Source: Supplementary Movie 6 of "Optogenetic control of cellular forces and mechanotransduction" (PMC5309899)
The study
The authors build light-gated tools in MDCK epithelial cells that move the catalytic (DHPH) domain of the RhoA activator ARHGEF11, fused to CRY2-mCherry (optoGEF-RhoA), to a chosen place in the cell. Blue light makes CRY2 bind its partner CIBN, which is anchored either at the plasma membrane or at mitochondria.

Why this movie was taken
It follows the actin cytoskeleton in the mitochondria-anchored version. MDCK cells express optoGEF-RhoA, mito-CIBN-GFP and lifeact-iRFP. Only the iRFP channel is shown, in greyscale: lifeact-iRFP reports F-actin, at the basal plane (spinning-disk confocal). Stated routine: 3 min imaging only, 11 min imaging with one blue pulse every 45 s, then 20 min imaging only. A blue point marks when the blue light is on. The printed clock runs from 0.75 to 37.50 min over 50 frames (about 0.75 min apart), slightly longer than the stated routine. Scale bar 10 µm.

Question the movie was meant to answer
Does basal F-actin change before, during or after blue illumination in these cells, and if so how, where and when?

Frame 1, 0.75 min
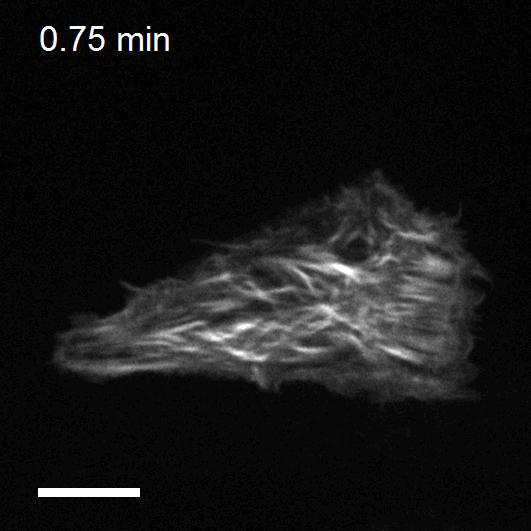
This MDCK cell is holding itself under tension with basal actin bundles that lifeact-iRFP makes visible. In cells generally, RhoA-GTP at the plasma membrane drives these bundles in two ways: formins such as mDia polymerise actin, and ROCK keeps myosin II phosphorylated so that it contracts the filaments against focal adhesions. The bundles turn over within minutes, so they need continued RhoA signalling.

The cell also carries optoGEF-RhoA, an ARHGEF11 DHPH domain that is expected to be mostly cytosolic in the dark, where some of it may reach membrane RhoA and raise baseline contractility. Blue light should make CRY2 bind CIBN on mitochondria and pull this GEF away from the membrane. The experiment asks whether basal F-actin then weakens, and whether it recovers once CRY2 reverts in the dark.

No blue point is shown, so this is the unstimulated state. The cell is spread and wedge-shaped, about 40 µm long, with dense bundles running mostly along its length from the narrow end. Shorter parallel bundles meet the broad edge nearly end-on, as fibres anchored at adhesions would, although adhesions and myosin are not labelled. Fine spikes fringe the margin. A small rounded gap in the actin is probably a vacuole or other inclusion. One frame cannot show how stable this network is.

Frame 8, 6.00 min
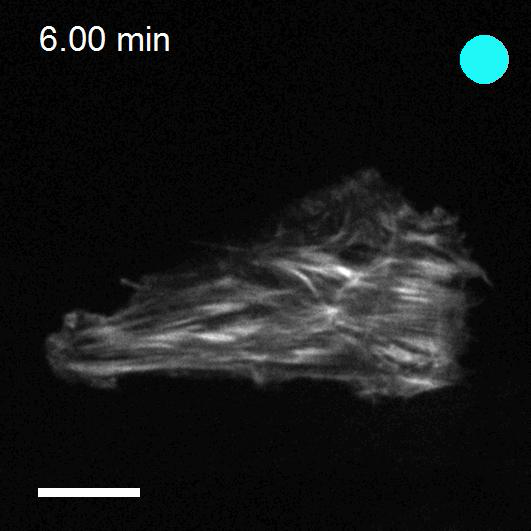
The cell begins to reorganise its basal actin within about 1.5 minutes of the first blue light. Before light, through 3.75 min, the network kept its layout and its total F-actin signal, although the lower corner of the broad edge was already drawing in by 1–2 µm. With the blue point on from 4.50 min, the wavy, crossing bundles become straighter and more aligned by 5.25 and 6.00 min, running from the narrow end to a bright node near the cell centre. Actin between them and in the peaked lobe dims, the rounded gap flattens, and the cell's basal signal falls by nearly a tenth. The corner moves in only slightly further. By 6.00 min small rounded bulges fringe the narrow end and part of the broad margin.

In other cells of this study, the GEF reaches mitochondria within 10–20 s of light, and in one followed for traction, forces start falling within a minute without a first rise. The straightening is therefore more likely to come from loss of the weaker mesh around anchored bundles than from rising tension. The bulges could be blebs, or early ruffles if falling RhoA releases Rac; lifeact alone cannot separate these. The signal was steady under the same imaging before light, so bleaching is an unlikely cause of the dimming.

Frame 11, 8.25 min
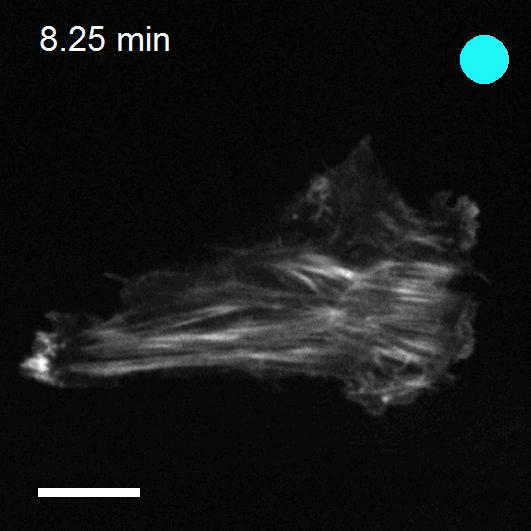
The cell is now shifting to protrusion. Its margin spreads steadily while its bundles lose actin, as expected if the GEF is being held at mitochondria and membrane RhoA activity is falling. The narrow end advances about 2.5 µm and the peaked lobe about 3 µm. A new bulge grows about 1.5 µm out of the lower margin, on the narrow-end side of the lower corner, while the corner itself keeps drawing in. Actin-rich, folded clusters build up at the narrow end and around the broad edge, ahead of the bundle tips. The central F-actin signal is now more than a quarter below its starting level; the bundles and central node dim but stay in place. Adhesions are not labelled here, but in another cell of this study given the same light, vinculin adhesions have lost about 30% of their signal by this time, so anchorage may already be weakening.

The bulges seen at 6.00 min have grown over minutes into folded, actin-rich ruffles. In fibroblasts, inhibiting the RhoA effector ROCK is enough to trigger edge protrusion with Rac1 activity at the edge (PMC4766498), so loss of RhoA signalling could free Arp2/3-driven assembly, and disassembling bundles could supply actin. Rac and myosin are not imaged, so both remain guesses.

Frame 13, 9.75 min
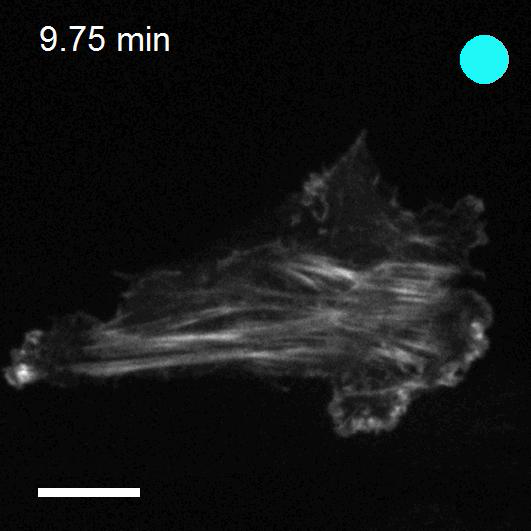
The cell is now extending flat, actin-edged lamellipodia at its broad end, while the older bundles behind them keep their layout and lose a little more signal. On the lower margin a rounded lobe pushes out about 2 µm at a steady rate, with F-actin concentrated in its rim. It passes a thin bundle that seems to mark the former edge, which stays in place as new membrane advances beyond it. The adjoining broad margin advances about 1.5 µm, leaving an actin-poor zone between the ruffled rim and the bundle tips. The narrow end gains at least as much and reaches the limit of the field, but the peaked lobe moves only about 0.5 µm, so its spreading is slowing.

Growth over minutes behind an actin-rich rim favours branched-actin assembly over blebbing, since blebs usually inflate within seconds. Lower RhoA-driven contractility probably permits this protrusion, yet the persistent bundles suggest that tension is only partly lost.

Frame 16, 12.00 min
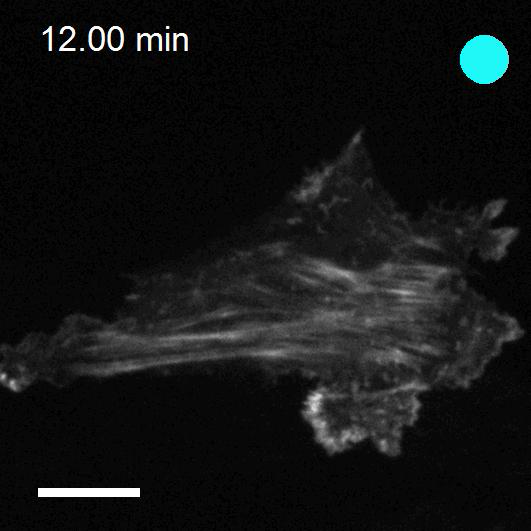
The cell keeps spreading under repeated blue pulses, and its protrusions are now changing from compact ruffled rims into broader, uneven lamellipodia. The broad margin advances about 3 µm and becomes pointed, the neighbouring ruffle extends a similar distance as two petals, and the narrow end runs out of the field. The lower lobe gains about 2 µm outward and nearly 3 µm toward the narrow end, while a notch splits its front.

Actin assembly is becoming patchy. The lobe's rim stays bright on the side nearer the narrow end but weakens on the opposite side, and the broad margin's bright clusters are largely gone by 12.00 min. A faint mesh with small puncta now occupies the actin-poor zone behind it, probably branched filaments left as the front advances. The peaked lobe has stopped advancing.

The bundles dim further, to little more than half their starting contrast, yet keep their layout, as does the thin bundle along the former edge. This still fits partial loss of RhoA-driven tension. Bleaching is an unlikely cause, because imaging alone did not dim the cell before light.

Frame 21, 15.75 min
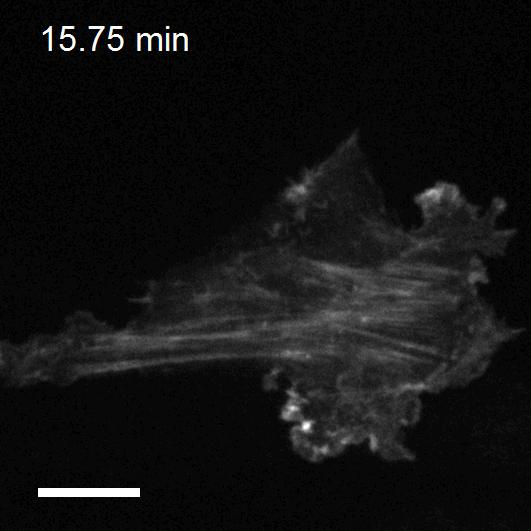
The cell is still in its protrusive, probably low-tension state as the blue pulses end. This is the first frame without the blue point. In other cells of this study, half the GEF leaves mitochondria in about 2 min and nearly all in about 5 min, so here much of it is probably still held there.

Protrusion now moves to new sites along the margin. The broad margin and petal tips make little net advance, but from 14.25 min an actin-rich ruffle swells about 2 µm out of the flank facing the peaked lobe. The lower lobe gains under 1 µm outward while its side nearer the narrow end spreads 2–4 µm, with F-actin gathered into bright folds that may be lifting or folding back.

The thin bundle along the former edge fades out by about 14.25 min, and the lobe merges with the cell body. Its local loss fits disassembly of a contractile edge cable. The main bundles dim further but keep their alignment and span. F-actin in the cell's centre is now about half its level before light, its lowest so far, while the pulses have continued for 11 min. Some structure persists, so the bundles are not lost completely.

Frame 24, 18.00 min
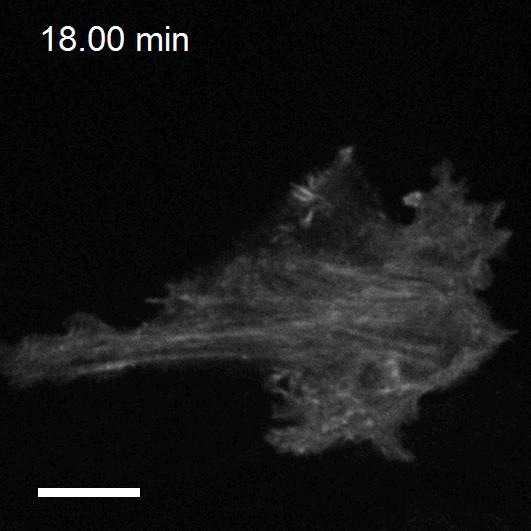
The cell is moving from active ruffling toward a stalled, partly retracting margin about three minutes after the last blue pulse. The peaked lobe pulls back about 1.5 µm, mostly after 16.50 min, with F-actin gathering at its tip and in short spikes along its flank. The pointed broad margin withdraws slightly, and a rounded flap beside the lower lobe collapses into a smooth concave edge.

Recovery is uneven. The lower lobe's actin-rich folds first concentrate, then flatten by 18.00 min as that side spreads about 2 µm toward the narrow end. The ruffle facing the peaked lobe also extends about 2 µm but loses its dense rim and becomes jagged.

Basal F-actin is already coming back, but as diffuse signal and not as bundles. The cell's total signal rises by about a fifth from 15.75 to 18.00 min, mostly after 16.50 min, while the main bundles keep losing contrast. This could be new fine mesh, perhaps with a focus shift. In other cells of this study most of the GEF has left mitochondria by this delay, so some is probably acting again at membrane RhoA, although ordinary ruffle turnover could explain the margin changes.

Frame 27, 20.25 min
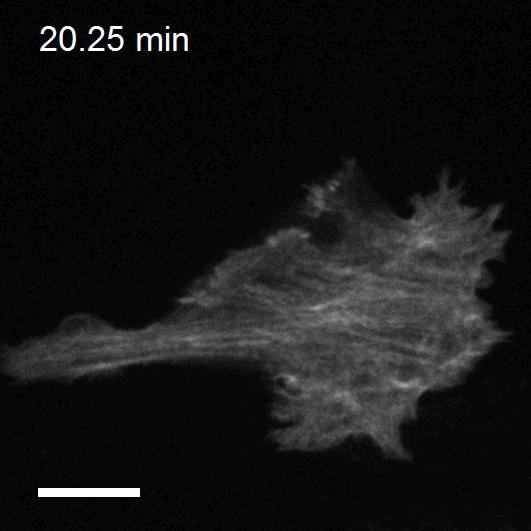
The cell is refilling its basal plane with F-actin, about five minutes after the last blue pulse, while its margin stalls or pulls in. Signal through the cell centre rises by about a fifth, still mainly as a diffuse mesh. Within it, fine filaments begin to show, with a short bright bundle strengthening from 19.50 min, but the thick bundles seen before light have not returned.

The peaked lobe withdraws another 1–1.5 µm and its bright spikes fade, while a round actin-poor gap becomes sharply outlined at its base. The flank toward the narrow end loses its long spike and gathers F-actin into a continuous, thickening rim by 19.50 min. The lower lobe and broad margin barely move, and the folds at the lobe's base shrink. In the former ruffle facing the peaked lobe, F-actin concentrates into a node with streaks reaching toward its spiky tips, perhaps converting branched mesh into bundles.

In other cells of this study the GEF is almost wholly off mitochondria by this delay, so returning GEF is probably reactivating membrane RhoA. Assembly of filaments thus seems to come before their bundling, although a focus change could also add diffuse signal.

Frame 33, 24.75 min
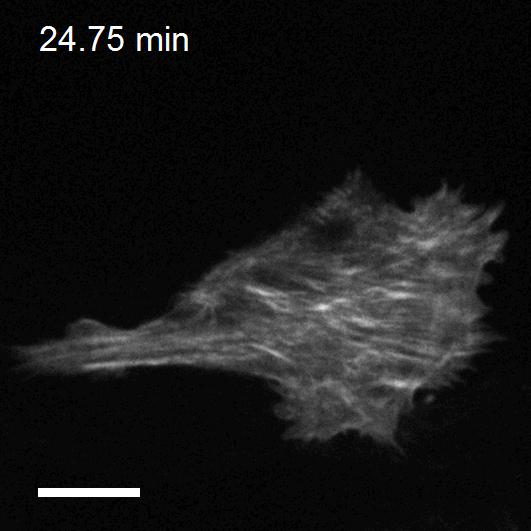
The cell is now rebuilding contractile bundles and pulling in its margin, about 6–10 minutes after the last blue pulse. Across the centre, diffuse F-actin resolves into many short, bright bundles, emerging by 21.75 min and strengthening steadily through 24.75 min. Many lie along the cell's length, and several meet at a central node. The cell's total F-actin signal is already back to its level before light by about 22 min, so the bundles now grow more by gathering filaments than by adding mass.

The edges change in step. The flank toward the narrow end loses its ruffled rim and becomes nearly straight up to the peaked lobe, which withdraws another 1 µm. The lower lobe withdraws about 0.5–1 µm and its basal folds disappear, leaving a smooth concave edge that joins the narrow end. The narrow end thins, and the petals facing the peaked lobe draw in about 1 µm.

Bundling, retraction and edge straightening together strengthen the case for recovering tension; refocusing alone would not move the margin. CRY2 reversion probably lets GEF reactivate membrane RhoA, with formins and myosin II rebuilding the bundles, although none of these is imaged. Like the crossing bundles before light, the new ones are short, but their contrast is still only about two thirds as strong.

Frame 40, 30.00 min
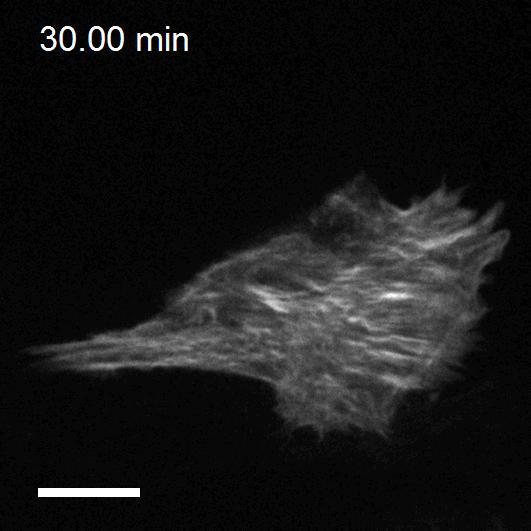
The cell keeps contracting slowly and is now rearranging its new bundles rather than adding many more, about 10–15 minutes after the last blue pulse. The central node breaks up by 27.75 min and a bundle near the narrow end's base fragments. Meanwhile, a short bundle nearer the broad end brightens, and parallel bundles below it become more distinct. A longer bundle strengthens into the base of the petals, which become smoother and finger-like. Opposite changes in neighbouring bundles argue for local actin turnover rather than a uniform focus change.

The pointed broad margin withdraws about 2 µm and the lower lobe 1–1.5 µm, losing its long spike. The narrow end shortens by about 1 µm and its side flap disappears. The petal tips hold, perhaps anchored by adhesions. The peaked lobe thins around an enlarged actin-poor gap, so recovery remains uneven.

This fits sustained membrane RhoA activity after CRY2 reversion. Overall bundle contrast hardly changes after 27.75 min, so assembly and disassembly are probably near a new balance. The bundles are about as long as those before light, though less contrasted.

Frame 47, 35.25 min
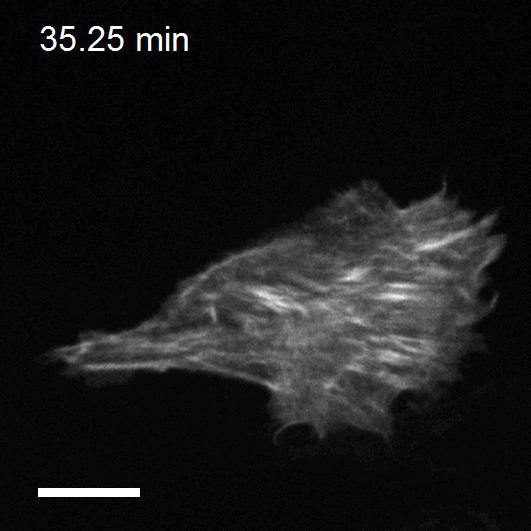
The cell is gathering F-actin into fewer, sturdier bundles about 15–20 minutes after the last blue pulse, while its overall bundle contrast stays nearly level. A short central bundle brightens from about 32.25 min, a second bundle forms beside the bright one nearer the broad end, and the bundle at the petals' base thickens. The lower parallel bundles become shorter and broader, perhaps as myosin II gathers them, while the mesh between them becomes brighter and more diffuse.

The margin responds as if under tension. The narrow end withdraws about 2 µm, mostly by 33.75 min, then stops as a blunt tip with small faint flaps. Its concave edge toward the lower lobe gains a brighter actin cable. The lower lobe and broad edge draw into arcs between curved spikes, probably where adhesions hold, and the petal tips barely move.

The peaked lobe's actin-poor gap brightens and dims from frame to frame together with the whole cell, so its apparent filling at 35.25 min is more likely a small focus or brightness fluctuation than actin recovery. The balance suggested at 30 min therefore holds for the network as a whole, with actin moving between individual bundles.

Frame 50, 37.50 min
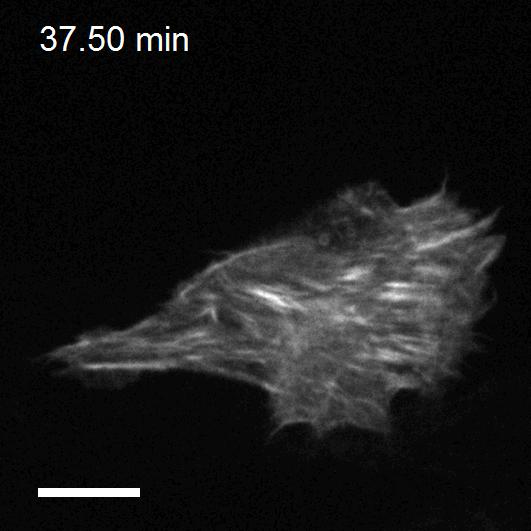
The cell ends the movie close to a slowly changing contractile state, about 22 minutes after the last blue pulse. The bright bundles in the centre and nearer the broad end stay in place with only small changes, while the bundle at the petals' base dims. The flank toward the peaked lobe gains a sharper actin edge, consistent with sustained tension. The broad edge and petal tips barely move, but the narrow end sends out a fine tip about 1 µm long and its faint side flaps persist, so some protrusion continues.

The peaked lobe's actin-poor gap keeps fluctuating with the whole cell's signal and shows no lasting change. A small actin ring at its base by 37.50 min may be a coated vesicle.

Overall, bundle loss and spreading under light, then bundling and retraction in darkness, fit reversible removal of GEF from membrane RhoA. The cell has regained its starting amount of basal F-actin and short bundles like those before light, in a new layout and with about four fifths of their contrast. In another cell of this study, vinculin adhesions halve and recover on a similar schedule. One cell without an unilluminated control still cannot prove the cause.

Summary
MDCK cells balance RhoA-driven contractile bundles, which pull on adhesions, against branched-actin protrusion, which in other cells is released when the RhoA effector ROCK is inhibited (PMC4766498). Here, blue light should sequester the GEF at mitochondria, lowering membrane RhoA activity; lifeact-iRFP shows only the F-actin outcome. Before light (0.75–3.75 min) the cell held short, bright, often crossing bundles with a steady total signal, while one corner slowly drew in. Within two minutes of light (4.50–6.00 min) the bundles straightened into longer arrays. From 8.25 to 15.00 min they dimmed, until central F-actin signal was about half its starting level, while ruffles and lamellipodia spread by several micrometres at the narrow end, lower lobe and broad margin. After the last pulse, protrusion persisted, then stalled at about 18 min. F-actin returned in two steps: diffuse signal rose from about 17 min and regained its total by about 22 min, then short bright bundles emerged and strengthened until about 28 min, as edges retracted into arcs. After that, actin moved between bundles with little overall change. The final bundles are short like the starting ones, with about four fifths of their contrast.

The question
Yes, basal F-actin changes, and the movie answers this clearly for timing and location but only partly for cause. Before light the layout is largely stable (0.75–3.75 min). During light, F-actin falls in the bundles and interior, especially the peaked lobe, while it gathers in ruffled margins (8.25, 9.75 and 12.00 min). After light, the bundles stay weak at 18.00 min, re-form across the centre by 24.75 min and are bright at 37.50 min as margins retract. The steady signal before light and its full return rule out bleaching as the main cause. Blue light itself is also unlikely: in this study's membrane-anchored cell, given the same routine, total basal F-actin signal rises by about 15% under light. RhoA, myosin and GEF location are not shown here, focus may vary, and this is one cell without an unilluminated control. Other cells of the study support the interpretation: the GEF reaches mitochondria within 20 s and leaves over about 5 min, traction falls within minutes, and vinculin adhesions halve and then recover.

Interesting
Bundles straightened and lengthened before fading (4.50–9.75 min). Losing the weaker mesh may leave well-anchored fibres; a brief rise in tension is less likely, since traction in another cell of this study fell without one. The straightening is clear, its cause uncertain; simultaneous RhoA-sensor, myosin and traction-force imaging in one cell would test it.

Loss of bundles coincided with ruffling at several separate margins, including both ends. Released Rac–Arp2/3 activity is plausible, moderately likely, and could compete with bundles for actin. A Rac sensor and the Arp2/3 inhibitor CK-666, with a light-insensitive CRY2 control, would test it.

Recovery separated filament mass from bundling: total signal was back about five minutes before bundle contrast levelled off. RhoA may first restore polymerisation through formins and only later myosin-driven bundling, or a focus shift may have added diffuse signal. This is a guess; myosin imaging with z-stacks would test it. Shape also kept a memory: the lower lobe formed under light remained, with concave edges, at 37.50 min, perhaps held by new adhesions, and the peaked lobe kept an actin-poor gap. Paxillin imaging and repeated light cycles would test this.

